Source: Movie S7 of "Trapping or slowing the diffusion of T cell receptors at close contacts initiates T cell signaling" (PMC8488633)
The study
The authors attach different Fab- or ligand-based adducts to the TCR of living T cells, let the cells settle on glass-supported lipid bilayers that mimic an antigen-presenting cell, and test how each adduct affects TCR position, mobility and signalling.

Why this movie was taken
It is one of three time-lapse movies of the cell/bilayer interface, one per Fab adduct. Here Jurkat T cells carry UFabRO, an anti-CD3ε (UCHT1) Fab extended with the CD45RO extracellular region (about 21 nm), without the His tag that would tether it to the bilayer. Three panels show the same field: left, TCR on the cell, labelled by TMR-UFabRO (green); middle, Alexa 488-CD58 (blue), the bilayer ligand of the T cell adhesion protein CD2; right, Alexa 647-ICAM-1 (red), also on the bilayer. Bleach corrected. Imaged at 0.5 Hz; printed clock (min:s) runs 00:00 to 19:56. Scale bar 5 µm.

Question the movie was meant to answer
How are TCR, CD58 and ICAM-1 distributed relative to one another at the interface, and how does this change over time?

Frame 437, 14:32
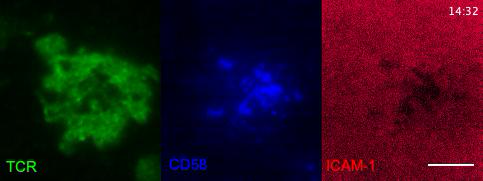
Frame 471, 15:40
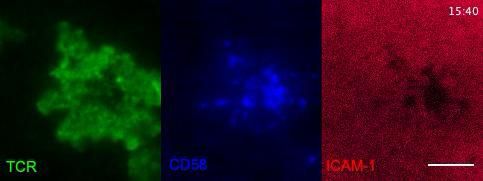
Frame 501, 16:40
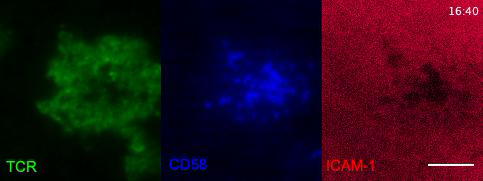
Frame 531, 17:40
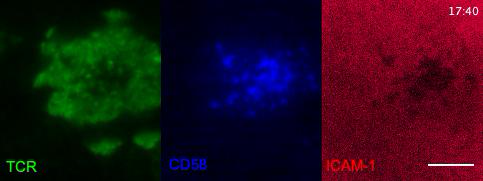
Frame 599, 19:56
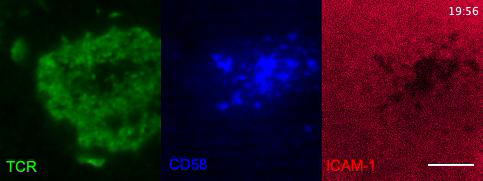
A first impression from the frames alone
The mature close contact migrates about 2 µm as a unit, away from the newly joined lower footprint. From 15:40 to 19:56 the densest CD58, the deepest ICAM-1 loss and the TCR clearing all shift the same way by roughly 1.5–2 µm (my estimate by eye against the scale bar). They move toward the upper margin while the footprint grows at the opposite, lower side. The left margin and overall upper limit stay roughly in place, and an outlying CD58 focus near the upper lobe moves slightly the other way, so stage drift does not easily explain it. Earlier, from about 08:52 to 15:40, the strongest focus stayed nearly still. The notes describe local remodelling without net flow, but this looks like late directed movement away from the footprint centre. Inference: the cell may be polarising and moving bound CD2–CD58 by cortical actin or with the cell body. Biased bond formation at one side and loss at the other could look the same.

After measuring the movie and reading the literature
A T cell's adhesion pattern turns, then reverses
In this one filmed cell the adhesion patch does not only slide about 2-3 micrometres: the pattern of adhesion spots, integrin-ligand holes and receptor texture also turns about 17-21 degrees clockwise, reverses, and turns about 28-30 degrees the other way; the cause is untested.

First, what is missing: this is one cell, with no second UFabRO time-lapse, no actin or cell-body marker and no force or turnover test. The motion is measured; its cause is not.

T cells grip this bilayer through CD2-CD58 bonds, forming close contacts that exclude ICAM-1 and, here, the lengthened TCR complex. The first reader saw the dense contact move as a unit late in the movie. The shift is real: CD58, the ICAM-1 hole and the TCR clearing move 2-3 µm between 15:40 and 19:56.

It is not only a shift. Right-hand foci swing up, lower-left foci go right, upper-left foci go left and down, and one left of centre barely moves. Uniform translation explains 7-24% of focus displacement; rotation with slight contraction explains 80-94%. Registration, checked on a synthetic turn, gives 28-30° counter-clockwise in all three channels, after 17-21° clockwise in the period that looked still. Of the tracked foci, 13 of 14 turn clockwise first; 13 of 13 and then 16 of 18 turn back.

Translation also matters. The patch centre moves up 1.7-1.9 µm, and around 461-493 the pattern moves up with almost no turn. The first reader's description fits that stretch. Nor is the turn rigid: the innermost CD58 ring hardly turns at first and later turns more than the edge.

I infer, at about 55%, that the cell or its whole cortex turned, because the TCR margin turns too. An internal swirl (about 30%) remains open. Biased bond gain and loss is less likely because foci persist while moving, but linking can swap identities in a dense patch and new foci do appear.

A bridge of TCR signal to a neighbour peaks at frames 467-475, in the reversal window. A second bridge at 555-571 brought no reversal, and the clockwise turn was under way before the corner neighbour brightened. I put a neighbour cause at about 25%.

Neither of two other movies turned on balance, although UFab CD58 rotated up to 8° for a while and came back. Those cells carry different adducts, so the difference cannot be assigned to the adduct.

The paper reports no turn. It says UFabRO cells show none of the other cells' rearrangements and that cells did not migrate from their contact point; the figures opened are static. The turn leaves its signalling conclusion untouched. My searches found no T cell match, but papers were read by word search only. This is a sound observation in one cell, with an open mechanism.

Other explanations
(Overlapping; not meant to sum to 100%.)
(a) Stage drift, focus or misalignment as the main cause, about 2%. Against: foci move in different directions at once. CD58 sharpness 0.043-0.058 shows some softening at 430-540. ICAM-1 background gave zero shift at left but may be fixed pattern; the upper patch was unusable.
(b) Pure translation of the contact, first reader: about 10% for the whole interval, but near-correct for about 461-493. A mixed turn plus shift is what the data show.
(c) Biased bond gain and loss as the main cause, about 10-15%. Against: many tracks last 60-160 frames and move 10-40 px; one right-hand focus was also followed by eye. For: new foci appear upper right from about frame 515; nearest-spot linking can swap identities in a dense patch; the fitted foci are the survivors.
(d) Cortical swirl inside a cell that does not turn, about 30%. For: unequal angle at centre and edge. Against: the TCR margin turns as well.
(e) Microtubule or centrosome swing: cannot tell, no marker.
(f) Passive turning by fluid flow, about 10%: not tested.

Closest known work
Nearest opened: PMC8488633 (source). Same movie; radial CD58 movement in S5/S6; no turn or CD58 motion described for S7. New here: the measured turn, its reversal and the accompanying shift, in one cell.
Nearest outside paper: PMC12936205 (opened, word search only): antigen-receptor microclusters moving outward with actin waves. Same: movement that is not simply inward. Differs: microclusters, not a whole adhesion pattern turning; the rotation hits shown were optics.
Others opened by word search only: PMC2912367 (altered actin flow in T cell synapses, no rotation match); PMC6156151 (actin review, none shown); PMC2586653 (Jurkat centrosome model, rotation is a model variable); PMC9142150 (B-cell actomyosin arcs, no match); PMC5775504 (synapse and kinapse modes, reference hits only).
Abstract only: PMC12387757, clockwise nuclear rotation in epithelial cells. Actin vortices in T and mast cells, recalled from memory, were searched for and not found: an untested lead.

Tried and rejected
First spot tracker gave no tracks because of a filter mistake, fixed in a check. Uniform translation fitted and found insufficient, except near 461-493. Fixed bilayer marks inconclusive. Footprint centroid unreliable because the cell runs off the panel edge and merges with other signal. Rotation windows 301-373 disagree between channels (CD58 -0.4, 1.3, -1.6; ICAM-1 0.0, 2.3, 0.6; TCR 0.7, 1.5, 1.2), so no turn is claimed there. Ownership of the lower lobes is unsettled; most of the shift (CD58 centroid y 91 to 74.5) was over by frame 539, before the lower lobe visibly joined at about 555. Spots near labels were removed from the a check fits but not from a check. My earlier wording that translation was small is withdrawn: it held for the mean of tracked foci (0.72 µm in 474-534), not for the patch centre.

